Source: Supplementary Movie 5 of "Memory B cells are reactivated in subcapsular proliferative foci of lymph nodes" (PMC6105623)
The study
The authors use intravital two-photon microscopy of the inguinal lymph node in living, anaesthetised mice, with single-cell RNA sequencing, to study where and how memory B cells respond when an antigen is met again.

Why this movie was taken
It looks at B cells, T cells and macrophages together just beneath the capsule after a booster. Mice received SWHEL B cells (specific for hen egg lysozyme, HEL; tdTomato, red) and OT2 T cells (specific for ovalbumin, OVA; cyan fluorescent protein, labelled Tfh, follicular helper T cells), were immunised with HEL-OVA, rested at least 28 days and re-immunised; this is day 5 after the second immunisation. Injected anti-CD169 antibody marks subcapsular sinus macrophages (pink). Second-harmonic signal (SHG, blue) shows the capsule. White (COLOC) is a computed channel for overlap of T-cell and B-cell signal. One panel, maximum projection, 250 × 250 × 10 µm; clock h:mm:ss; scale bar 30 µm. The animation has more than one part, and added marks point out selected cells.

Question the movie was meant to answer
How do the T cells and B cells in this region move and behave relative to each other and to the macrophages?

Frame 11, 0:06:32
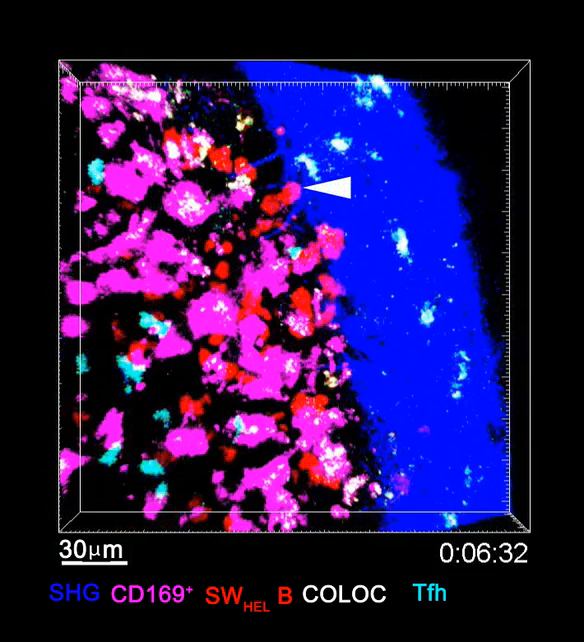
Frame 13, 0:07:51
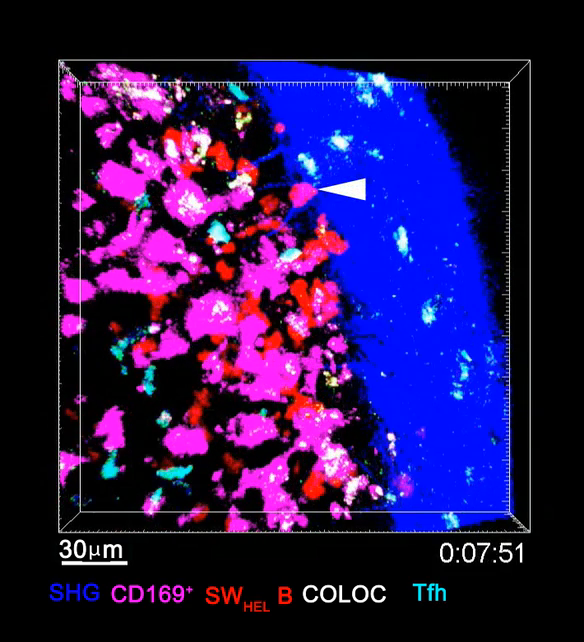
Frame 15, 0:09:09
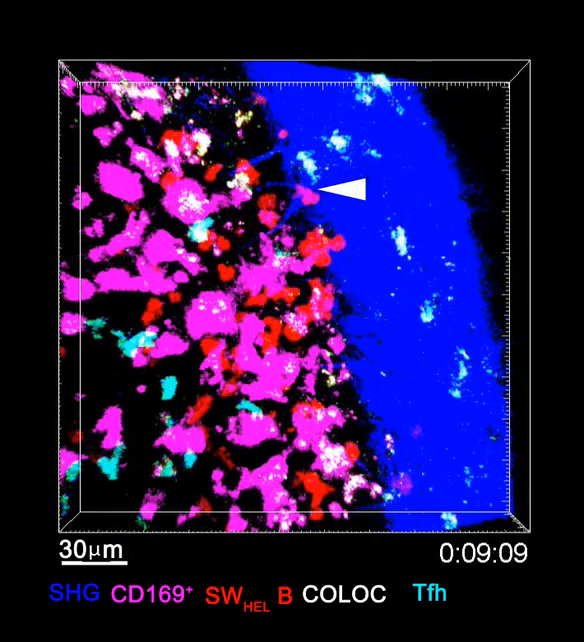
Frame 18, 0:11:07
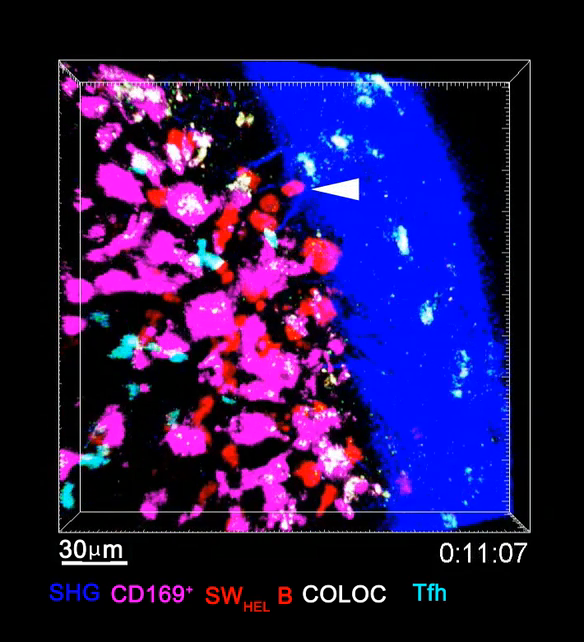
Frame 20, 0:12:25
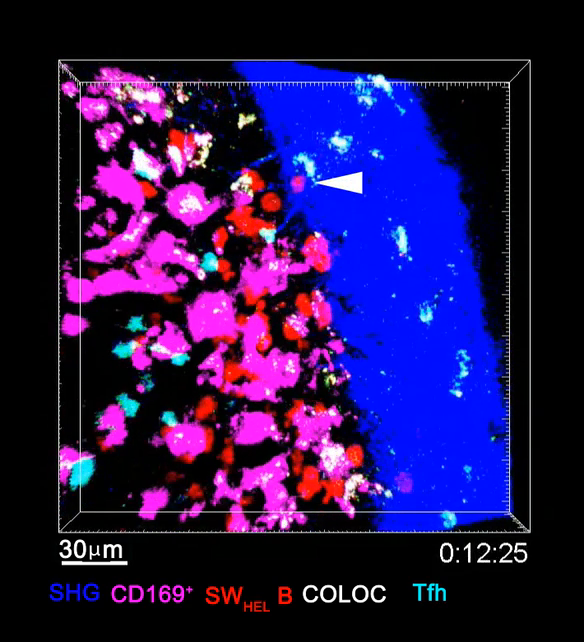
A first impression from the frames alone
A sinus B cell rounds up, moves to and fro, then travels along the capsule in two long steps separated by a pause. Seen: the B cell is irregular at first and becomes nearly circular at about 13:00. It stays within roughly 10 µm until 17:39. It then takes a step of about 23 µm in one 39 s interval (18:18 to 18:57) and another of about 22 µm (22:53 to 23:32), with several quiet minutes and a small reversal between them. It is gone by 24:50. Known from other work: lymphocytes in the sinus can attach, flutter in flow and be carried away. Inference: the cell attaches and detaches repeatedly in lymph flow. This would allow a reactivated memory B cell to reseed new sites along the rim, as well as to leave the node. Identity across the fade at 18:18 is not certain.

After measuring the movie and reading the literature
One B cell leaves in jumps and pauses
One marked B cell just under the lymph-node capsule wanders, becomes rounder, and then moves along the capsule in two quick runs with a pause between; this is a single cell, it nearly vanishes from view just before the first run, neither lymph flow nor attachment was measured, and the authors already point it out as leaving in lymph flow.

What cannot be tested comes first. There is no flow tracer, no fast sampling and no adhesion test, and this is one marked cell with two runs and one pause. The other movies are too crowded and too slow to add a case. The cause is therefore inferred.

Memory B cells that meet antigen again gather beneath the lymph-node capsule, beside the sinus through which lymph flows. The authors mark one such cell with a white triangle. The first reader saw it round up, hover and travel in two long steps, and proposed repeated attachment and release.

The motion is largely there. The movie's second part replays the recording without arrowheads, and capsule landmarks stay within 2.9 µm after registration. For about 11 minutes the cell makes steps of 0.2 to 6.6 µm with reversals, over some 13 µm. It is irregular to frame 20 and nearly circular in frames 21-23. It then moves 23 and 10 µm in successive intervals, pauses for about two minutes, speeds up, and jumps about 21 µm.

Several measurements weaken the story. Before the first run the cell fades to a smear, probably leaving the thin slab in depth, and a larger, speckled object returns. The same look at frames 21-22 favours one cell, but identity is inferred. Roundness is not kept in every frame. The two long steps differ in direction by about 35°, and a 6 µm step goes backwards just before the fade. They are only 2 to 3.5 times its next largest steps. The one other capsule-side cell I could follow vanished without a jump. The final disappearance is most likely an exit from the field.

Carriage by lymph remains the best explanation, at about 60%, and the authors say it in the caption. Fast crawling, at about 25%, is a live rival. What holds the cell between runs is open. Strands meet the capsule about 16 µm apart and the first run passes one of them; T cells arriving by lymph are stopped mechanically by such strands. Active tethering, known for innate-like lymphocytes, would look the same. Reseeding is not seen, and B cells moving along the sinus, pausing and returning are already reported.

Fig. 3, which cites this movie, plots T-B contacts, not sinus exit.

Verdict: a real but single, undersampled example of known behaviour, whose main message is in the caption. Only the run-pause-run description of this cell is added.

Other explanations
These overlap and do not add to 100%.
1. Two different cells joined across frame 29 (about 20%). For: near-complete fade, then a larger, brighter, speckled object 23 µm away. Against: same look at frames 21-22 fading through 23; no second round cell seen close by in frames 27-30. The second run would survive, the first would not.
2. Fast crawling in the sinus (about 25%). For: 32-35 µm/min is high but not impossible as a peak (established knowledge); gradual speeding up at 34-36; aspect 0.71-0.82 in several frames; backward step 27-28; B cells migrating along the SCS reported in PMC9072412. Against: round in frames 21-23 and 33-36 (0.85-0.93), no elongated polarised shape. Shape between frames is unknown.
3. Active tethering and release (about 25%, the reader's reading). For: attachment, fluttering and loss in flow of innate-like lymphocytes in PMC5017864. Against: nothing here separates it from mechanical hold-up; adhesion not measured.
4. Drift, registration or replay artefact (<3%): jitter at most 2.9 µm; the replay shows the same.
5. Depth motion in a perspective view (<5% as the whole cause): explains size and brightness changes and perhaps a few µm, not over 20 µm (inference).

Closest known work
Nearest: PMC9072412 (opened, passages): intravital imaging of GC-emigrant B cells entering the SCS, some moving along it, some pausing at macrophages and returning to the follicle. Same: antigen-experienced B cells moving along the SCS, with pauses; also covers the recycling idea. Differs: primary response, popliteal node; passages read do not describe rounding and a run-pause-run path.
PMC5017864 (opened, passages): innate-like lymphocytes rounded in the SCS, attached and fluttering after LFA-1 blockade, carried off in lymph after added CD169 blockade. Differs: not B cells, blockade.
PMC7048855 (opened, passages): the SCS as a 3D sieve that stops lymph-borne T cells mechanically. Differs: T cells injected into afferent lymph.
PMC6105623 (source): says this cell leaves in lymph flow.
PMC3365896 (search entry only): CD169 blebs on lymphocytes; not needed here.
Earlier work on capture by flow in cortical sinuses is recalled from memory; searches did not return it: a lead, not a test.
What is left as new: only the step-by-step description of one recall-response B cell.

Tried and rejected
Drift or splice artefact: rejected by landmark registration and the unarrowed replay. CD169 uptake as the reason for the pink colour: not needed, the same tint appears over SHG with CD169 off. Division: one round object, no two daughters seen. Small red fragments at frames 36-37 lie close to where a similar spot sat at frames 8-17, before the cell came, so not read as shed pieces. Other movies: sampling and crowding too poor. Failed measurements: first control tracks returned nothing (wrong start points); the 'static neighbour' and cell B tracks jumped to other objects, and the edge-cell and low-cell tracks mostly failed. There is therefore no population distribution of step sizes for comparison.

